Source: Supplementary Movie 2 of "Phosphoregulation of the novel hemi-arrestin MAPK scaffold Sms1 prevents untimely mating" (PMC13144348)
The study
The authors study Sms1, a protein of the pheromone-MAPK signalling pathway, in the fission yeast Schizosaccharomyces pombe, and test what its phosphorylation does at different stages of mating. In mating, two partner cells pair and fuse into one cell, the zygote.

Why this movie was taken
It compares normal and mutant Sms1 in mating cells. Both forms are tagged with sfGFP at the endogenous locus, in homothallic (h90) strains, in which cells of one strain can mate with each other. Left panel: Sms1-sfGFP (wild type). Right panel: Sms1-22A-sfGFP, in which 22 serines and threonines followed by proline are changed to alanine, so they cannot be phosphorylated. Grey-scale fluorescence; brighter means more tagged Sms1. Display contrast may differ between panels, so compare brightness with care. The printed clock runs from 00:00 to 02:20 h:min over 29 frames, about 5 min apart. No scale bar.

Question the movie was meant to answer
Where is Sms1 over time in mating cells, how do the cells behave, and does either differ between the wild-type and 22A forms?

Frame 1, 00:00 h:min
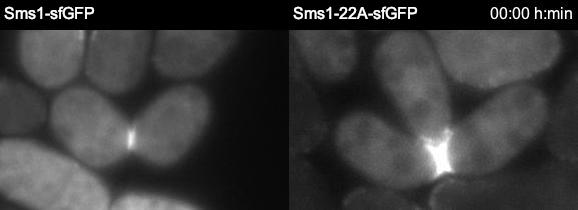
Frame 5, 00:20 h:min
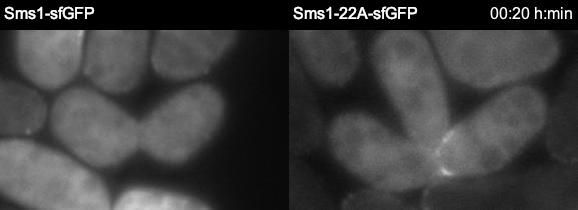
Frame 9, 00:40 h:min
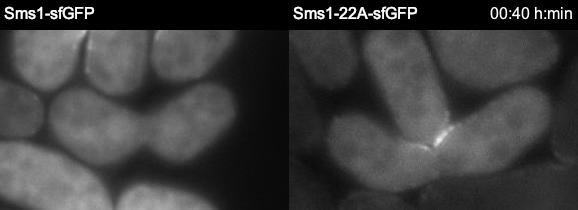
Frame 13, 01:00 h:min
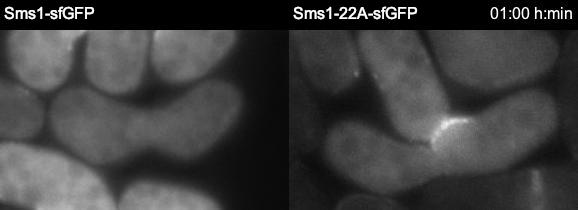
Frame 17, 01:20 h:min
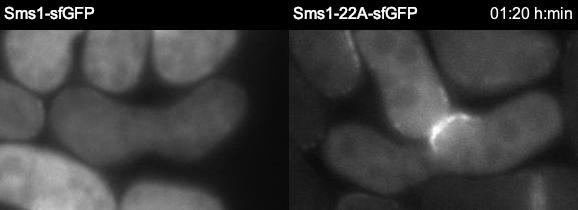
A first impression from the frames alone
The second mating zone seems to regrow from a remnant of the first, so shutdown may never have been complete. Frames: Sms1-22A first lines one cell's tip as a bent band facing both the left partner and the third cell (00:15). The segment toward the fusing partner is lost. The segment toward the third cell stays as a weak line at 00:20 and a faint patch at 00:25, and the spot at 00:30 and line at 00:35 grow at nearly the same place. Inference: the zygote may fail to erase a pre-existing zone rather than start a new one. This points to incomplete removal or local positive feedback, with phosphorylation perhaps needed to take signal below a threshold. Focus change and the unresolved membranes of two cells limit this reading.

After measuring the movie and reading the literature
Mutant mating signal nearly vanishes, then returns nearby
In the one filmed yeast zygote whose Sms1 lacks 22 phosphorylation sites, the signal on its contact with a third cell fades almost to nothing and rebuilds on that contact within 5-10 minutes, but the movie cannot tell whether it regrows from a leftover, starts afresh, or at first belongs to the third cell.

The evidence is one 22A zygote, one focal plane and 5-min steps. The tests that would decide the question, cell ownership of the faint signal, fusion time and a z-stack, cannot be run on this movie.

After fusion a fission yeast zygote normally dismantles its mating zone. In the one wild-type pair shown, the Sms1 line is at cytoplasm level by 00:10 and does not return up to 00:50. The first reader proposed that in the 22A zygote part of the old zone, facing a third cell, is never erased and seeds the second zone.

The sequence is real. On the right-lobe/third-cell contact, integrated excess falls from 14800 at 00:15 to 320 at 00:25 and is 9907 at 00:35. The 00:25 patch is above noise: 28.8 against at most 18.6 in 300 cytoplasmic segments, while the fusing segment is at background. Edge sharpness and cytoplasmic texture do not change over the dip.

'The same place' is only partly right. Across 45 analysis settings the brightest point jumps from index 15 to 27 to 12 in frames 5, 6 and 7, so the strongest 00:25 patch lies about 1 um from the 00:30 spot, and its own position is then dark. Against a fresh start, a weak knot remains at 00:25 about 0.3 um from that spot, and the frame-5 profile resembles frames 7 and 8 moderately (r 0.34-0.37). A second third-cell-facing segment, on the left lobe, also returns, but its lows and its first return are borderline.

I favour near-complete collapse and renewed accumulation at the third-cell contact (about 50%) over a surviving seed (about 30%). In support, 2 of 2 third-cell-facing segments return and the fusing segment does not, and one 4A zygote in Fig. 6H has a zone away from its fusion site. That the neighbour sets the place is inference. The early signal could also be on the third cell (about 15%), since no cleft separates the membranes until about frame 10; only later does the arc clearly follow the zygote lobe.

The source paper already says Sms1-22A 'remained polarised' and shows this very cell, but Fig. 6G jumps from 0 to 35 min. I found the dip in no figure or passage read. The nearest paper, PMC7815208, shows both behaviours in other mutants: patches that disperse and re-form in mei3-delta, and patches that often never disassemble in mei2-delta zygotes. What remains new is a time course in one zygote: near-loss, then return, of an Sms1 lacking these sites.

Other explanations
1) Remnant seed with local positive feedback (first reader), about 30%. For: signal above null at every frame on this contact; mid-contact knots at index about 15, 16, 12 in frames 5, 6, 7; frame 5 vs 7-8 correlation 0.34-0.37. Against: brightest residual vanishes; frame 6 does not predict frame 7 (r -0.37). 2) The 00:20-00:30 signal lies wholly or partly on the third cell, about 15%. For: membranes unresolved, no dark cleft until about frame 10, every returning segment touches the third cell. Against: from about frame 12 the arc follows the right lobe beyond the contact, so the later zone is at least partly the zygote's; this says nothing about frames 5-7. 3) The junction leaves the focal plane and exaggerates the dip, about 5%. Against: steady edge sharpness and cytoplasmic texture. A z-stack is needed to exclude it.

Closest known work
Nearest opened paper: PMC7815208. mei3-delta zygotes rapidly disperse Scd2 and Myo52 from the fusion site and then form short-lived new patches; in mei2-delta and double mutants patches frequently do not disassemble and projections grow from the fusion neck. Same: both alternatives here, disperse and re-form or never disassemble, are known in zygotes. Different: other markers and mutations. Source PMC13144348 (opened): persistence and ectopic growth reported. PMC13108886 (opened, searched passages): cortical CRIB-GFP disappears quickly after fusion in wild type but persists in ras1.G17V cells; no dip and return found there. PMC6070293 (title and abstract only): Ras1 patch appearance and disappearance by feedback before partner fusion. Left as new: only the time course of near-loss and return on one contact in 1 22A zygote.

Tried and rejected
Dismissing the 00:25 patch as noise: rejected (28.8 against null maximum 18.6). A single continuous remnant: not supported by the frame 5-6 and 6-7 profiles, but not excluded, because frame 5 resembles frames 7-8. Clean proof of restart from zero in the left segment: withdrawn as strong evidence, because its frame-7 peak is only borderline background, its frame-8 return only just exceeds the null, and its owner is unknown. Global defocus or exposure change: not found. Cytoplasmic mixing as a fusion clock: impossible with one tag in both cells. Supp. Movie 1 as a repeat: no zygotes.

